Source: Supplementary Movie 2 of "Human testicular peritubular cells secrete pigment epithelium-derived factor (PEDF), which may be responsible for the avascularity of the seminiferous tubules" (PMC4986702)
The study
The authors culture human testicular peritubular cells (HTPCs), which form the wall of the seminiferous tubules and secrete pigment epithelium-derived factor (PEDF), and study their interaction with human umbilical vein endothelial cells (HUVECs).

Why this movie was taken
It is a co-culture experiment. The two cell types were seeded on either side of a removable chamber, leaving a cell-free gap (printed as 500 nm, presumably 500 µm). From the figure legend, HTPCs are on the left and HUVECs on the right. The medium contained 1.5 µg/ml PEDF antibody, either active or heat-inactivated as control; the caption does not say which, and an untreated co-culture cannot be excluded. Transmitted-light images, no fluorescence; one picture every 20 min for about 48 h. Coloured dots and lines are manual tracks of ten HUVECs (ImageJ); colours only tell tracks apart. Single panel, no printed clock or scale bar.

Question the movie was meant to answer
How do HUVECs move over time, relative to the gap and the HTPCs, under this condition?

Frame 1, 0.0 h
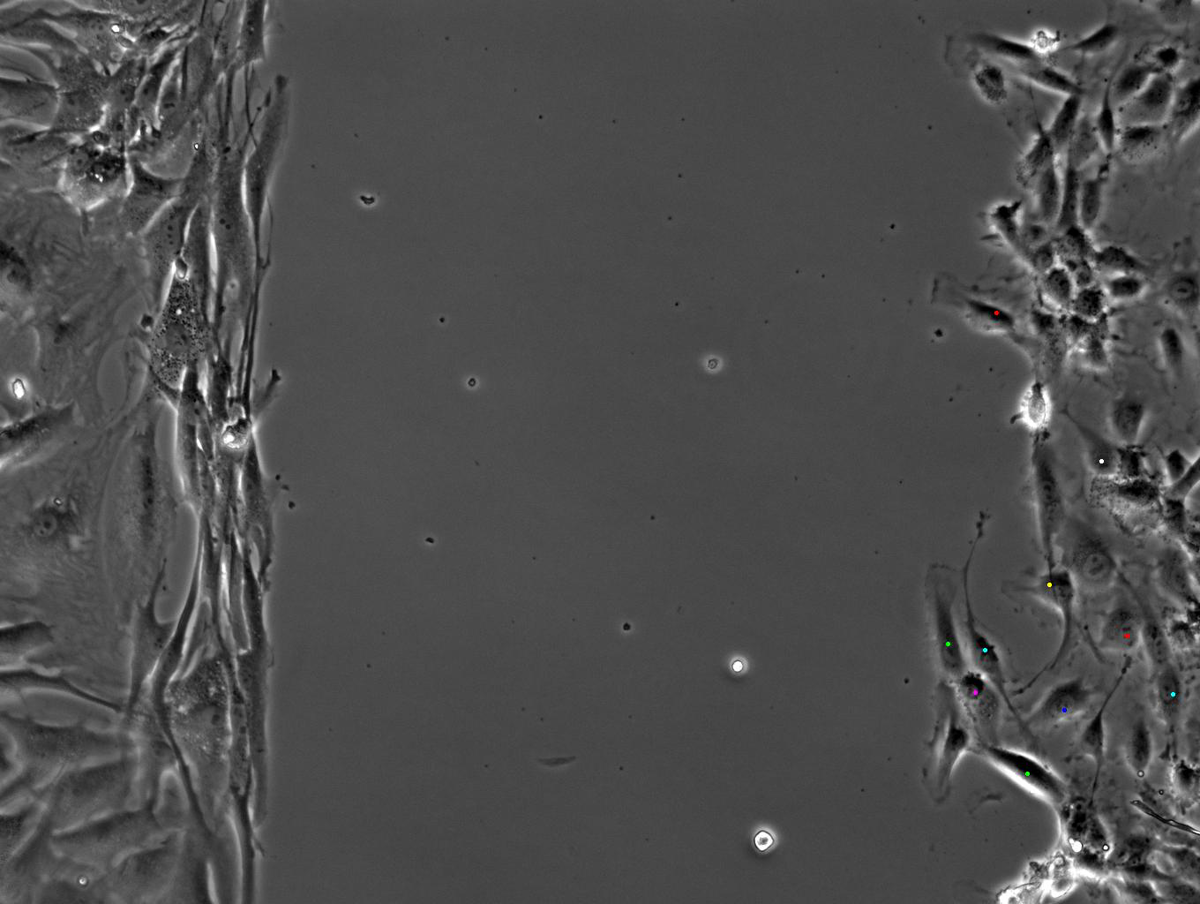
Two cell populations that meet at the testicular tubule wall face each other across bare substrate. The peritubular cells (HTPCs) are smooth-muscle-like cells that secrete PEDF. The HUVECs stand in for capillary endothelium, which normally sprouts by extending actin-driven lamellae, gripping the matrix and pulling the cell body forward. In other systems PEDF restrains endothelial migration and survival, so HTPC-derived PEDF could help keep vessels out of the tubule. If it diffuses across the gap and acts this way, active antibody should free the HUVECs to advance, whereas heat-inactivated antibody should leave the restraint in place. Which condition this is remains unknown, so motion alone cannot settle PEDF's role.

At the start the gap is open, with only scattered debris and rounded, probably detached cells in it. The HTPCs hold a compact border of long, overlapping spindles aligned along the former chamber wall, with broad, flat cells behind. The HUVECs form a looser, ragged front with spaces between cells. Several are already polarized: the tracked cell beside the upper cluster spreads a thin lamella into the gap, while the foremost lower cell extends one roughly along the edge. Motile machinery therefore appears engaged, but one frame shows neither speed nor a shared direction.

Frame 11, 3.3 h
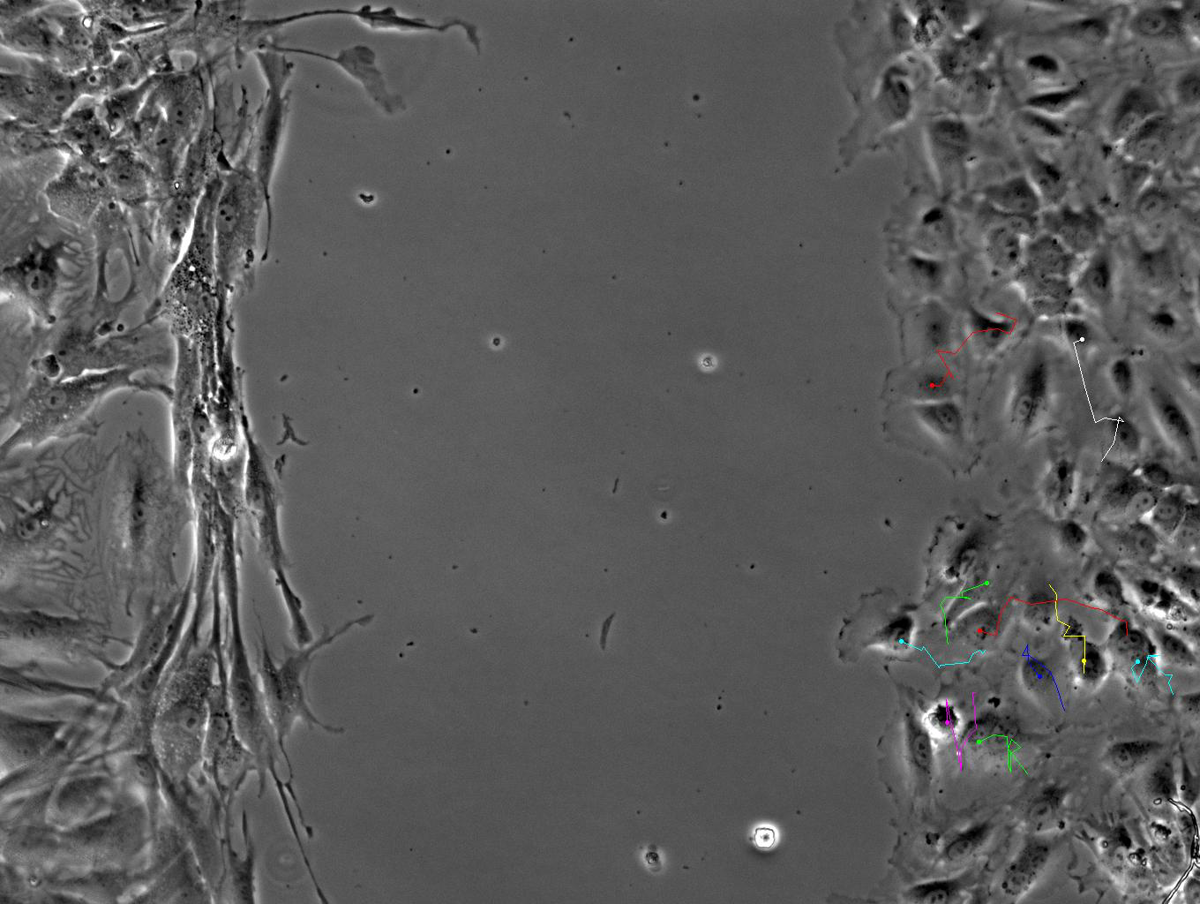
The HUVECs first re-spread, then begin a slow, uneven advance. Within 0.7 h the shrunken, tapered cells flatten and close most of the spaces between them, too fast for growth and probably actin-driven re-adhesion after chamber removal or medium change. Some of the tapered shapes I read as polarization were therefore probably retraction.

Later, broad ruffled lamellae push the front modestly into the gap, but the tracks share no direction. One edge cell heads straight in and an interior cell moves up behind it, while a former leader turns back and others drift sideways, so crowding and neighbour contact probably steer them as much as free space does. The upper tracked edge cell rounds up by 2.3 h and two adjacent flat cells lie there by 3.3 h, suggesting division; another tracked cell remains rounded, fate unclear.

The HTPCs also invade: their aligned border splays, and long spindle processes reach into the gap. PEDF's role remains unresolved.

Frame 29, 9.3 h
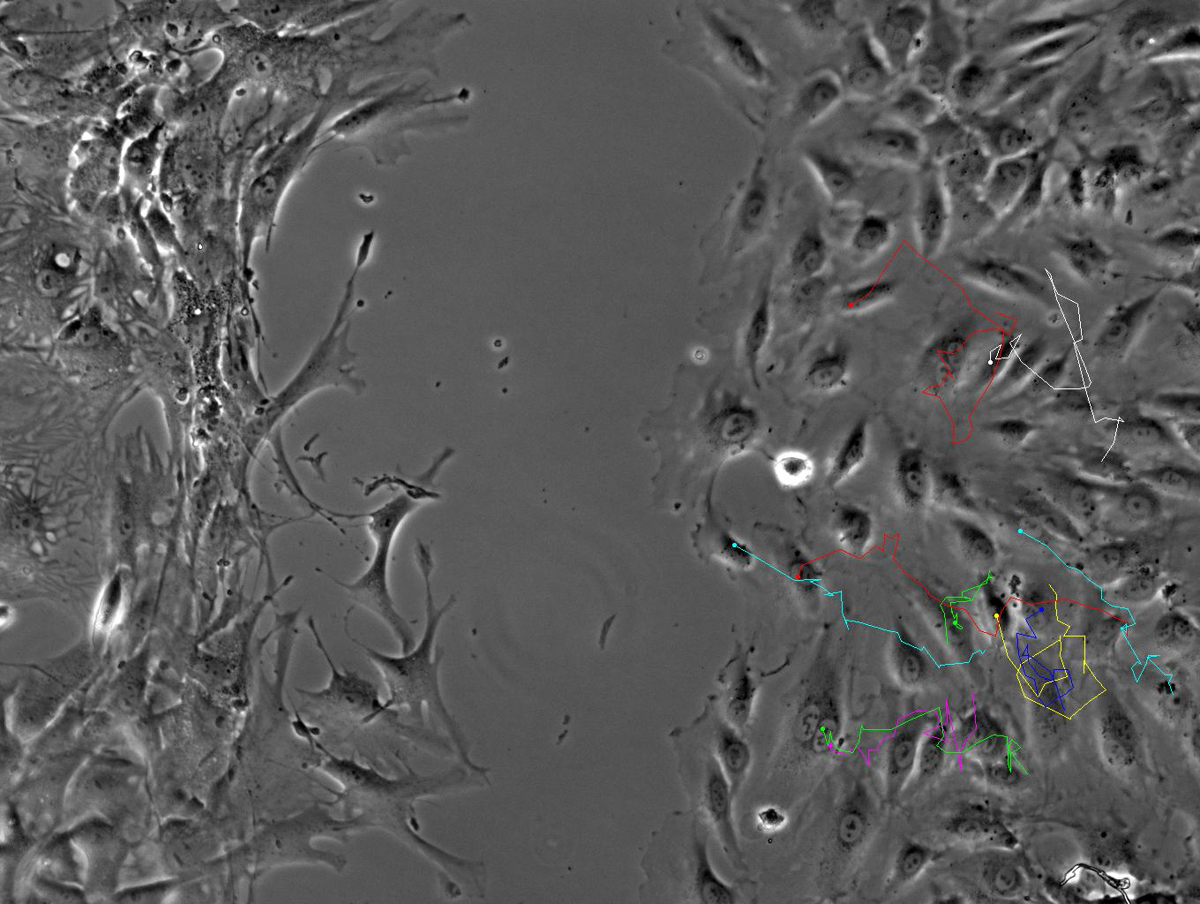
The HUVECs now advance as a joined sheet. Neighbouring lamellae fill the bay between the two front lobes by 5.3 h, and the margin then moves steadily, taking roughly a third of the remaining gap by 9.3 h, about 20–25 µm/h if the starting gap was 500 µm. Cells behind it spread and sit farther apart, so migration and flattening, more than division, probably supply the cover. Division still reaches the very front: the lower leader rounds at 7.7 h and is two daughters by 8.3 h, and its track follows the leading daughter, which sets off gapward within the hour. Mitosis therefore only briefly interrupts leading.

The tracks now share a gapward bias. A follower moves up behind the leader, and a rear cell joins mainly after 7 h, as if space freed at the front releases the cells behind. Not all comply: two interior neighbours circle each other, and the upper edge cell drops back, is overtaken, then turns gapward. Near 4.0–4.3 h the lower rounded cell's track shifts onto its tracked neighbour, so two tracks then follow one broad cell with two touching nuclei in a shared cytoplasm. Earlier failed cytokinesis or fusion could have made it; neither is seen. A bright untracked cell beside it is two-lobed at 4.7 h, probably the original rounded cell dividing. Another cell near the front is round at 9.3 h and may be entering mitosis.

The HTPCs' aligned border loosens as branched single cells crawl out, extending and retracting processes. The populations have not touched, and the HUVECs show no lasting stall as they approach. That argues against complete restraint, but does not identify the antibody condition.

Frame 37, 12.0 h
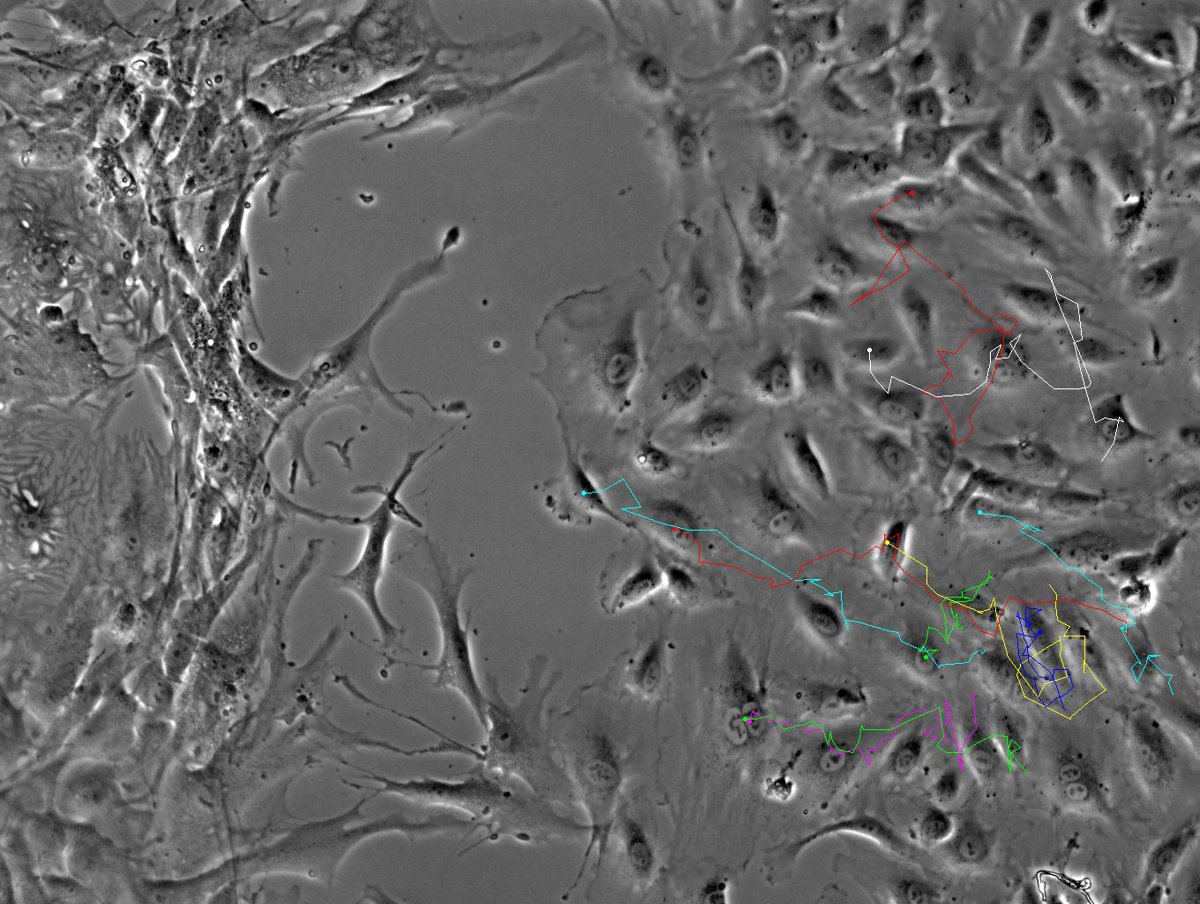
The two populations now meet. HTPCs lengthen their spindle bodies and processes across the lower gap while HUVECs spread toward them, and by about 11.7 h their edges touch there; an upper HTPC process also comes within reach of the endothelial border. The HUVECs neither recoil nor stop on approach, but contact is too recent to judge its effect.

The HUVEC sheet keeps advancing, with a broad lamella swelling out above the tracked leader. Leader and follower continue gapward in line, and one of the two circling cells breaks away to move in behind them, while its partner stays put. This supports space opening at the front as a release for some rear cells. The upper edge cell again turns back, so bias is not uniform.

The rounded cell near the front does divide, splitting in two by 9.7 h and re-spreading afterward. Division therefore contributes, though migration still dominates. None of this identifies the antibody condition.

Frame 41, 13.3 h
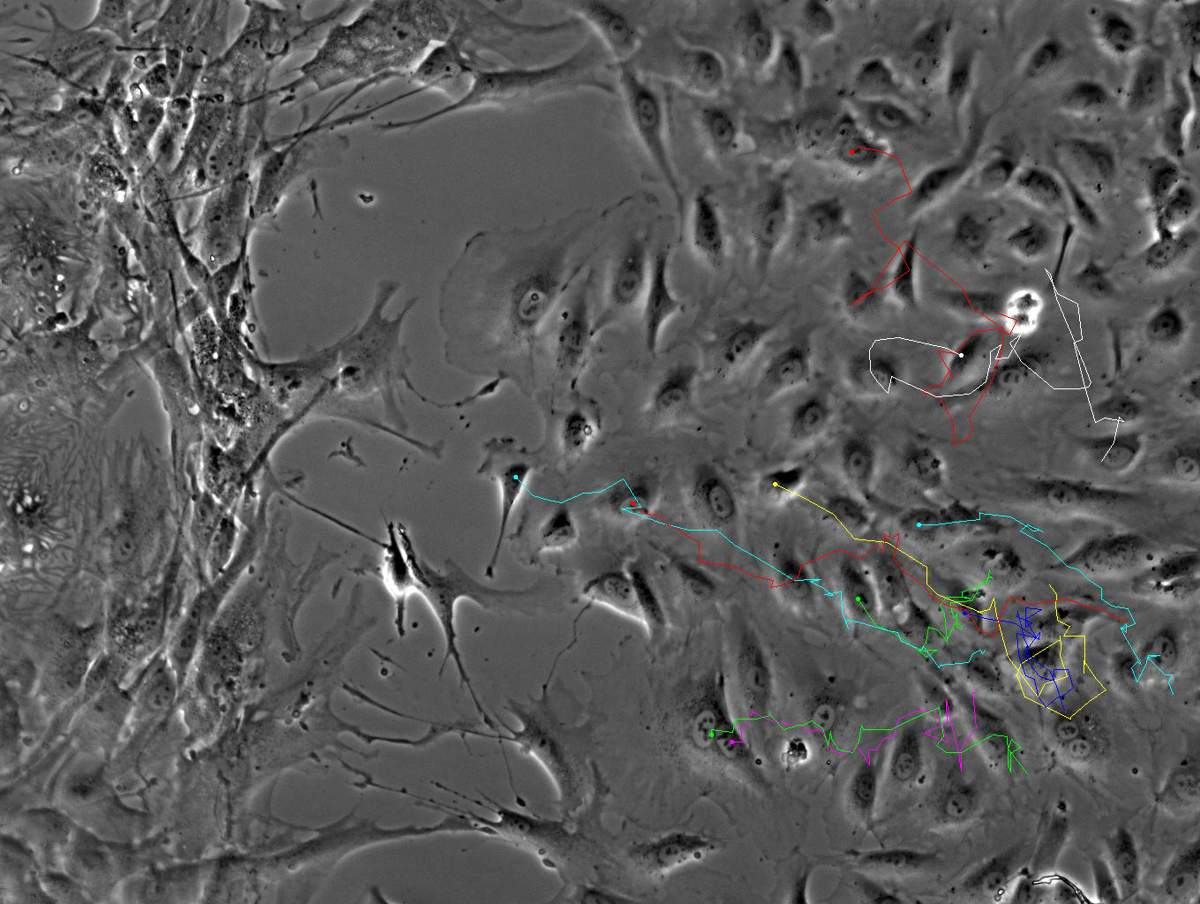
The HUVEC sheet keeps pushing into the gap, now by more than its leader's effort. The cell above the leader spreads a broad lamella forward, while the leader narrows to a spindle with a trailing tail, as if its rear adhesions release late. The cell that escaped the circling pair covers nearly twice the leader's distance. It is compact and rounded near 13.0 h, then flattens without dividing, so weak adhesion probably helps it slip between neighbours. Its former partner now also heads gapward, extending the release rearward.

The upper edge cell turns gapward again, but another upper tracked cell loops back through the sheet, so local jostling still overrides the bias. Beside it, an untracked cell rounds up and splits within about 40 min, adding cells behind the front.

HTPCs remodel rather than simply advance: an upper process retracts and broadens, another reaches toward the endothelium, and a lone cell contracts sharply. At the lower contact, neither population shows wholesale retreat.

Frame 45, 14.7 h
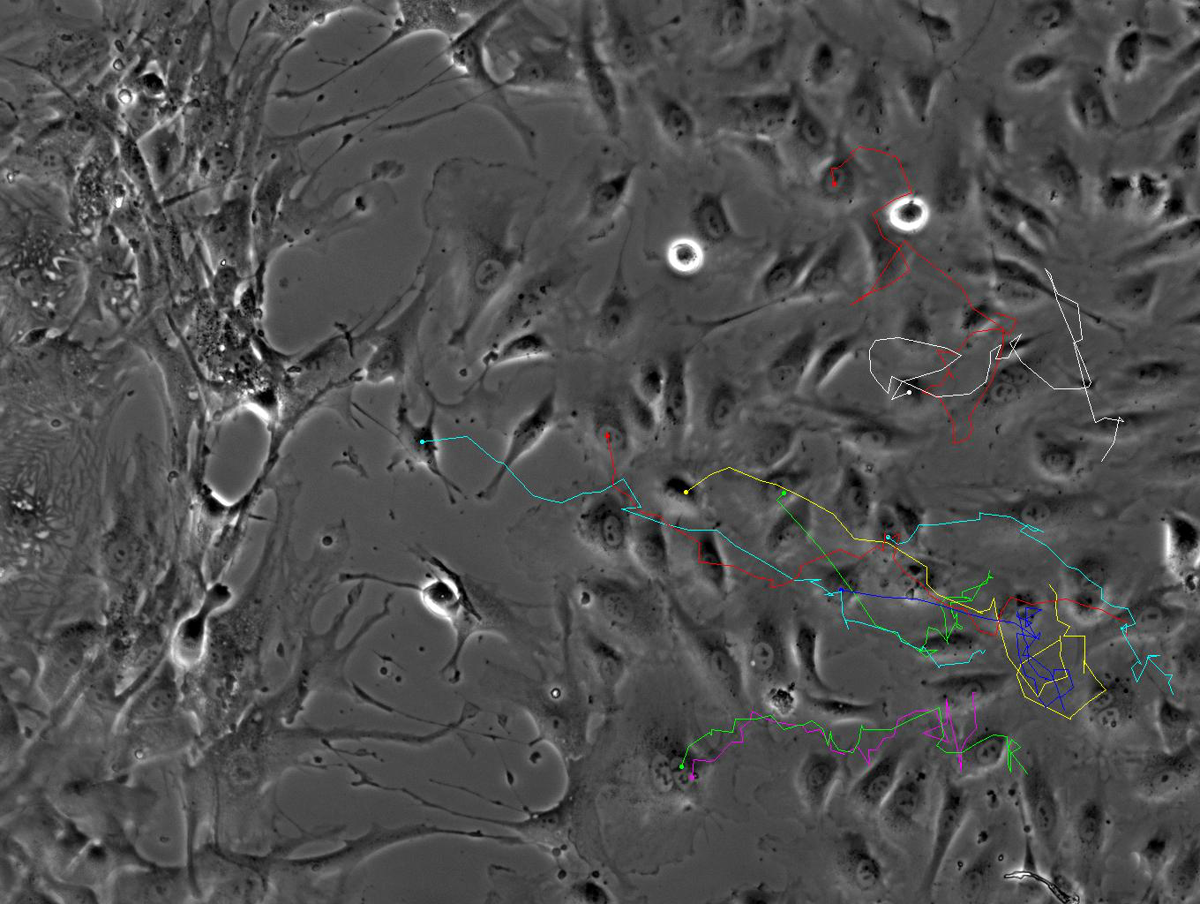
The HUVEC advance becomes uneven as individual cells break from the sheet. The leader slows until about 14.0 h, then crosses open substrate as a narrow spindle and ends close to an HTPC process, with another spindle behind it. Its former follower turns sideways, so their earlier alignment probably reflected shared space more than firm coupling. Meanwhile the upper lobe's broad lamella gains little.

Movement continues behind the front: both cells of the former circling pair move well gapward, and the broad two-nucleus cell, followed by two tracks, also advances, so a doubled nucleus does not stop migration. The upper tracks still wander. An untracked HUVEC rounds by 14.0 h and leaves two adjacent cells by 14.7 h, suggesting division; two newly rounded cells have unclear fates.

The HTPC side is retracting in places. Between 14.0 and 14.3 h a smooth-rimmed opening appears in its border beside a rounding, pear-shaped cell, probably from contractile pull or lost adhesion. The lone cell balls up further and the upper process withdraws. Because the opening lies away from the endothelium, HUVEC contact is an unlikely cause there.

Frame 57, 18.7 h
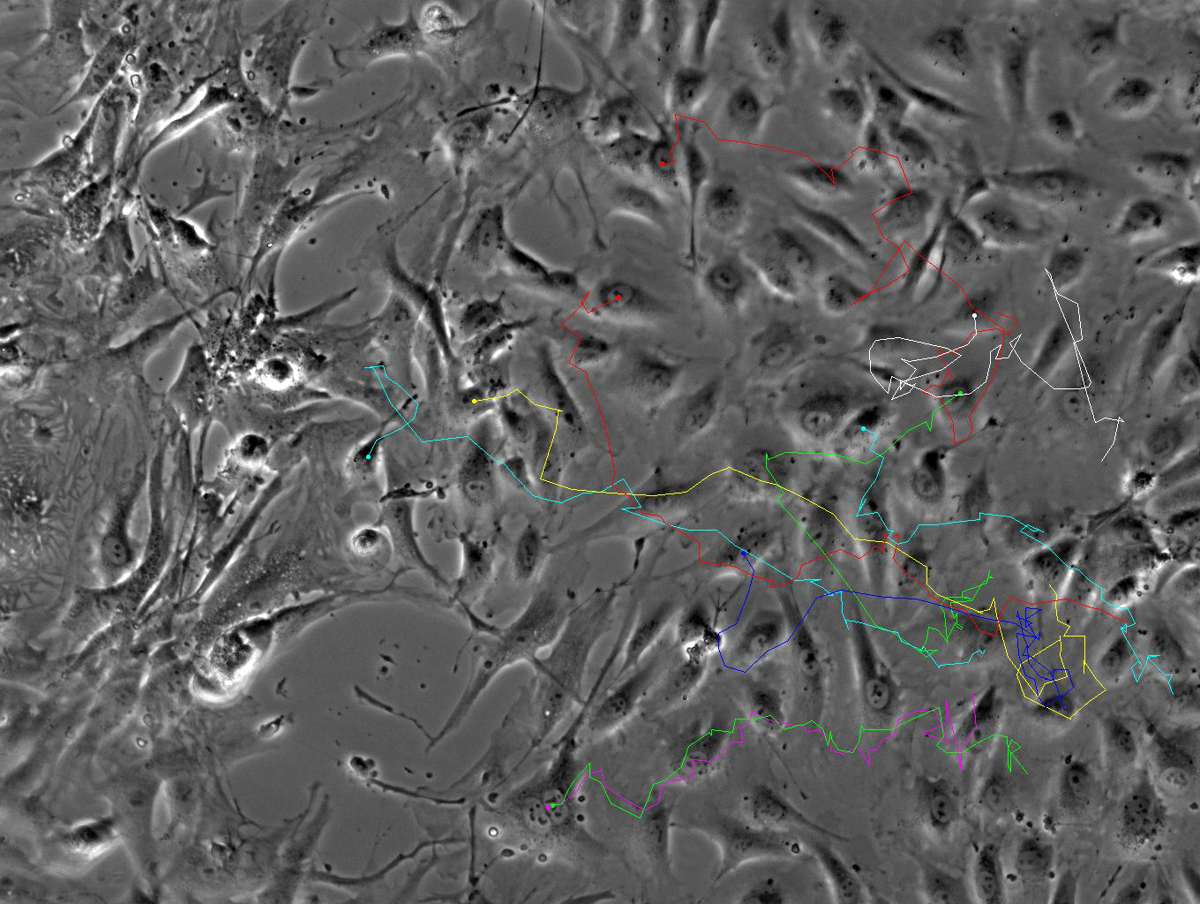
The HUVEC sheet loses its shared gapward direction where it runs into the HTPCs. It has already covered most of the gap; by 16.7 h the upper part is reduced to isolated pockets, and the middle pocket closes by 18.7 h. The leader reaches the HTPC border by about 15.3 h, then doubles back and shifts along it. Its former follower moves along the front and turns back, and two interior cells also turn sideways or rearward. Contact inhibition and lost free space are the likely causes; a local HTPC signal is possible.

Where room remains, cells still advance: the two-nucleus cell moves gapward, and the upper wanderer runs forward before halting among crowded cells. The first escapee from the circling pair divides: it is round at 17.0 h, two touching round daughters at 17.7 h, and flat again by 18.3–18.7 h.

The HTPCs tear open faster than they crawl. Between 14.7 and 15.0 h a spread HTPC at the lower border snaps into a refractile, star-like body drawn away on taut strands, then shortens into a thick bright cell by 16.0 h, and the ground it covered joins the lower bare pocket. The speed fits contraction after lost adhesion, and it happens well away from the HUVEC front. The earlier upper opening, by contrast, is sealed by 16.7 h. HTPCs then spread more broadly at the border, but the lower pocket stays open. The antibody condition remains unresolved.

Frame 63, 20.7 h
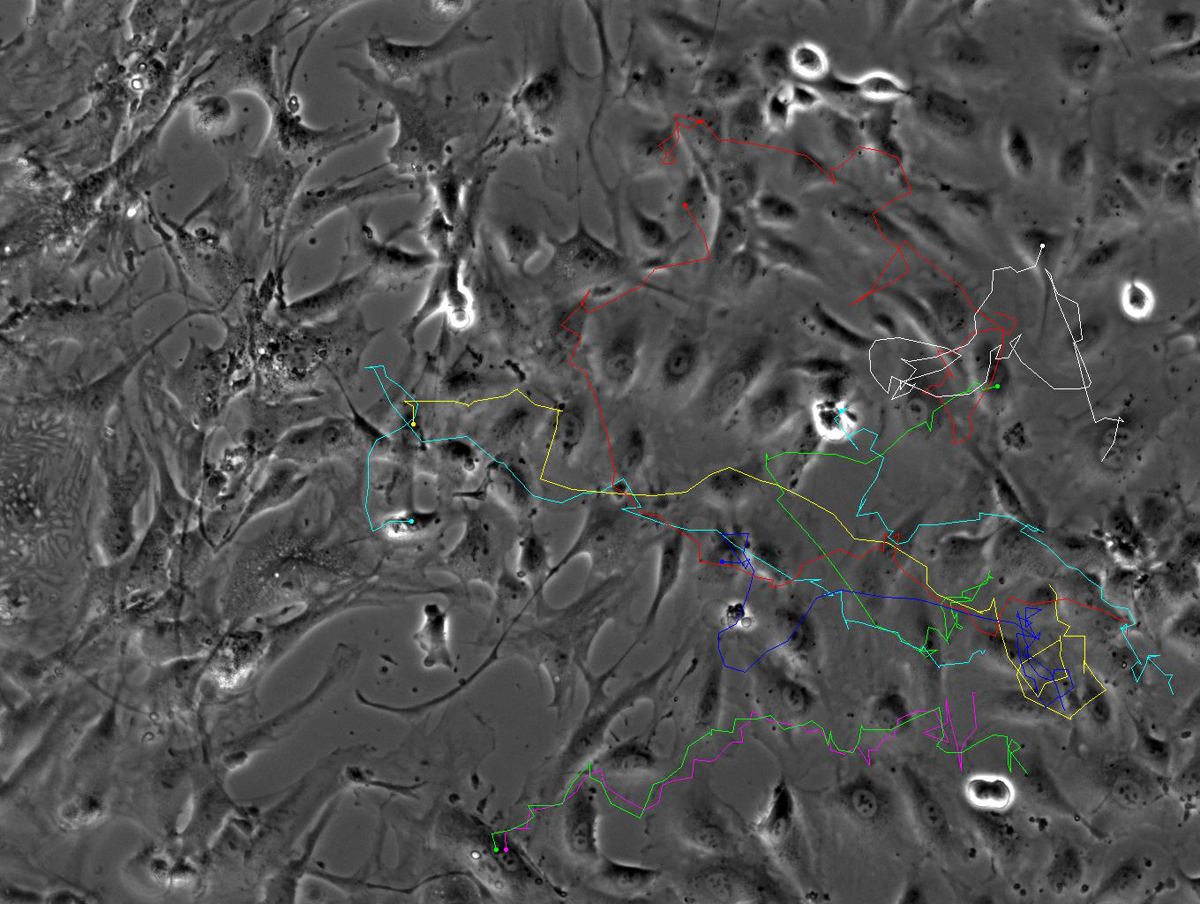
The HUVECs are shifting from filling the gap to rearranging within a nearly continuous layer. One interior cell reverses and moves back through the sheet, the upper wanderer only jitters in place, and two rear cells drift away from the HTPCs. Between them, flat cells settle into a regular, evenly spaced row, as expected when neighbours restrict movement.

The leader slides along the HTPC border, then turns back from it and contracts after about 19.7 h. The first escapee does the opposite, edging farther among the HTPCs until about 20.3 h. Contact therefore redirects HUVECs without excluding them all, which favours local crowding and contact over a uniform soluble repellent. The two-nucleus cell still advances beside the remaining open pocket, and HTPC processes and broad lamellae are narrowing that pocket.

Proliferation continues behind the front: one untracked HUVEC rounds by 20.3 h and is two-lobed by 20.7 h. Several other cells are rounded. An irregular, blebbed-looking one beside a tracked cell could be dying. The antibody condition stays unresolved.

